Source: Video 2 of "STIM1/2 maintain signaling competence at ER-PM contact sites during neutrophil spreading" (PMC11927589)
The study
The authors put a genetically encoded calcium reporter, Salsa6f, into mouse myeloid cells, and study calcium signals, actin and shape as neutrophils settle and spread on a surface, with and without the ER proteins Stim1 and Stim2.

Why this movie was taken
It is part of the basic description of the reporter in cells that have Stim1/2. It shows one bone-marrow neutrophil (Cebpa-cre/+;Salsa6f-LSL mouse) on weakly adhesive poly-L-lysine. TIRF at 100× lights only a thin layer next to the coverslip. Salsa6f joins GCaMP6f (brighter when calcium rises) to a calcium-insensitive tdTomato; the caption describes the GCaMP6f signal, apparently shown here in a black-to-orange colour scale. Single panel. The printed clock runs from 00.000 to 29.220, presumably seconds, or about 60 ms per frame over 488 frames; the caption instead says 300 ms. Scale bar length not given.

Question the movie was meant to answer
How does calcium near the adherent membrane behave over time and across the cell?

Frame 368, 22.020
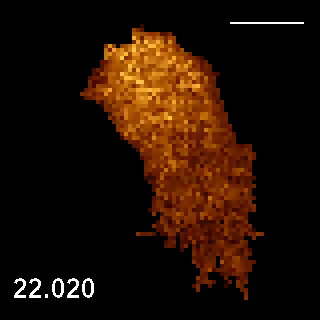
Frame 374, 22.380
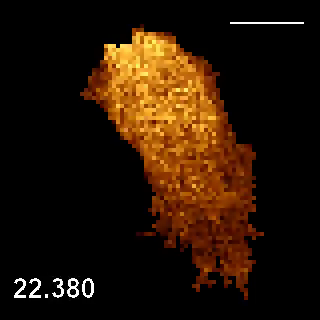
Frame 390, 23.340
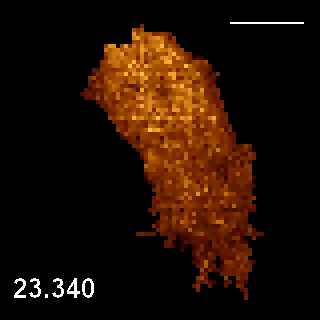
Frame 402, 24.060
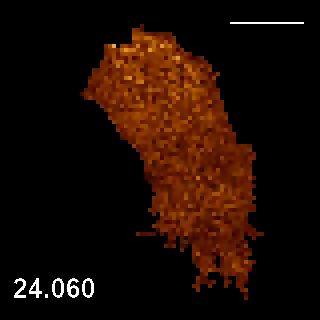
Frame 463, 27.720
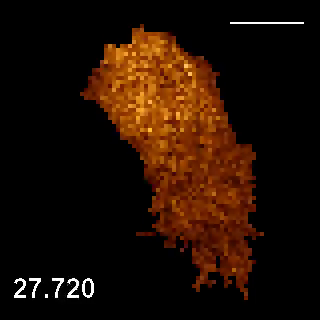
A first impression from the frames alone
Two-stage ignition: a local burst falters before the full transient takes off. In the third transient the concave site jumps at 21.66 s and sags until about 21.84 s before the broad end climbs. Before the fourth, a site brightens at 27.24 s for two frames, fades by about 27.5 s leaving a faint lift, and the main rise begins at 27.60 s. A trigger followed by a delayed regenerative response suggests a threshold, with the residual calcium or recruited neighbouring channels deciding whether the cell fires. Puffs that precede global signals are known in other cells (PMC7253181), but a pause of a few hundred milliseconds in a neutrophil deserves attention. With two examples, coincidence is possible.

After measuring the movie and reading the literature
A local calcium burst precedes the full transient
In one spreading mouse neutrophil, two of four calcium transients were preceded by a brief burst in nearly the same spot, about 2-3 micrometres across, which spread out and levelled off for about a fifth to a third of a second before calcium took off across the broad end.

Whether the local burst triggers the full transient is untested: that needs many cells and calcium buffering, and this movie offers one cell and four transients. What can be said is that two of the four show the described sequence, the fourth clearly and the third less so.

Before the fourth the cell is quiet. At 27.24 s a patch about 2 µm across on the concave side of the broad end brightens for two frames (147 to 204, baseline sd 7). It then fades to 167. The broad end as a whole does not fade: it steps from 149 to 162 and stays flat (slope -0.05 ± 0.36 per frame), then climbs steeply from 27.60 s. Distant pixels gain as the centre falls. The 'falter' is therefore mainly spreading. Before the third transient the core goes 156, 230, 192, but a slow lift was already under way and the stall is not statistically firm.

A blind detector puts both bursts above permuted noise (7.8 and 6.3 against 5.9), the second only narrowly. The steady narrow end argues against flicker. Transients 2, 3 and 4 start within about 1 µm of one another, away from where transients 3 and 4 later peak. Two random bursts would both fall just before an onset about 1% of the time, a post hoc figure.

Diffusion of the burst at 5-10 µm²/s fits the fourth pause without clearance; with clearance at the rate of the transient decay it fits worse. Some release may thus continue during the pause.

Several results speak against a simple threshold. The second transient hesitates for one frame only and the first has no burst. A lift at 18.3-19.4 s reached the pause level without firing for about 2.5 s, and four decay tails passed that level without firing. Residual calcium alone does not decide. The simplest account is a puff at a favoured site, diffusion, and a random wait until other sites join. IP3 receptors are plausible, since PLC inhibition cuts transients, but the bursts were not tested.

Fig. S1D plots only the second transient, and the text passages read mention no precursor. The other calcium figures opened do not show subcellular dynamics. The caption's 300 ms conflicts with the clock, which the authors' plot follows.

Local signals before global ones are known in cell lines and oocytes, as are fixed puff sites. What is left is a small neutrophil example. The ten TIRF recordings the paper mentions would allow the count.

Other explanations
1) No separate stage: the burst is the first step of an ordinary stochastic onset and the pause a chance gap, perhaps with continuing weak release (about 22%). For: transient 3 was already creeping up and its stall is not firm; transient 2 hesitates one frame only; the diffusion check allows release in the pause. Against: in transient 4 the broad end is flat for six frames between a step and a fast rise.
2) A common upstream cause (IP3 or influx) drives burst and transient with no triggering (about 9%). For: slow lift before transient 3; transient 1 without a burst. Against: nothing visible before transient 4 (broad sd 1.7). IP3 is not observed.
3) Noise, flicker, refocus or movement (about 2%). For: the fourth exceeds the permuted maximum only narrowly. Against: two frames, same place as the third, narrow end steady at 133-136, no repeated frames, outline looks unchanged.
4) Local membrane approach into the TIRF field (about 2%). tdTomato is not shown, so this cannot be tested directly. Against: outward spread, recurrence at calcium onsets.
CLOCK: caption 300 ms, printed clock 60 ms; Fig. S1D uses the clock. At 300 ms the pauses would be about 1-1.5 s and the fitted diffusion about five times slower.

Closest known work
Nearest: PMC7253181 (opened, passages). HEK and HeLa cells in TIRF: puffs flurry in the foot and rising phase of global IP3 signals, while a diffuse mode sustains them. Same: local events near the membrane ahead of the global rise. Differs: agonist-driven cell lines, flurries rather than one burst, no neutrophils.
PMC3432517 (opened, passages): states, citing Marchant & Parker 2001, that several local signals usually precede a wave, with slow Ca2+ accumulation between them. Same: proposed mechanism. Differs: oocytes and models.
PMC4288706 (opened, passages): puff-to-wave transition, sensitivity to residual calcium. Differs: model and oocytes.
PMC8302619 (opened, passages): puffs recur at fixed IP3-receptor clusters under the membrane. Same: recurrent site. Differs: HeLa/HEK cells.
PMC5702060 (search abstract only): immobile puff sites in HEK cells.
From memory, not found or opened: Hillson & Hallett 2007, Cell Calcium, puffs and global waves in human neutrophils; a lead that would make this more ordinary.
Left as new: only a single local burst followed by a 0.2-0.3 s plateau in a spontaneously active mouse neutrophil, 2 of 4 transients in one cell.

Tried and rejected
Noise: exceeded in both events, narrowly in the fourth. Display nonlinearity: red and green channels agree. 'The burst is simply cleared': the sum does not fall, and no-spread models fit badly. 'Diffusion at the measured clearance rate explains the whole pause': fits worse than no clearance, so weak release may continue. 'Every transient has it': false, 2 of 4. 'A raised level always ignites': false, the 18.3-19.4 s lift and four decay tails did not; the 18.4-18.9 s lift is centred at (14,33), about 2 µm from the hot spot. Lifts before transients 1 and 3 do precede ignition, but counting them is circular because a rise must pass through that level. Detections in decay phases set aside because falling baselines distort the local score. Weak single-frame detections at 5.4 and 17.16 s lie within the permuted range. Other movies: too slow.

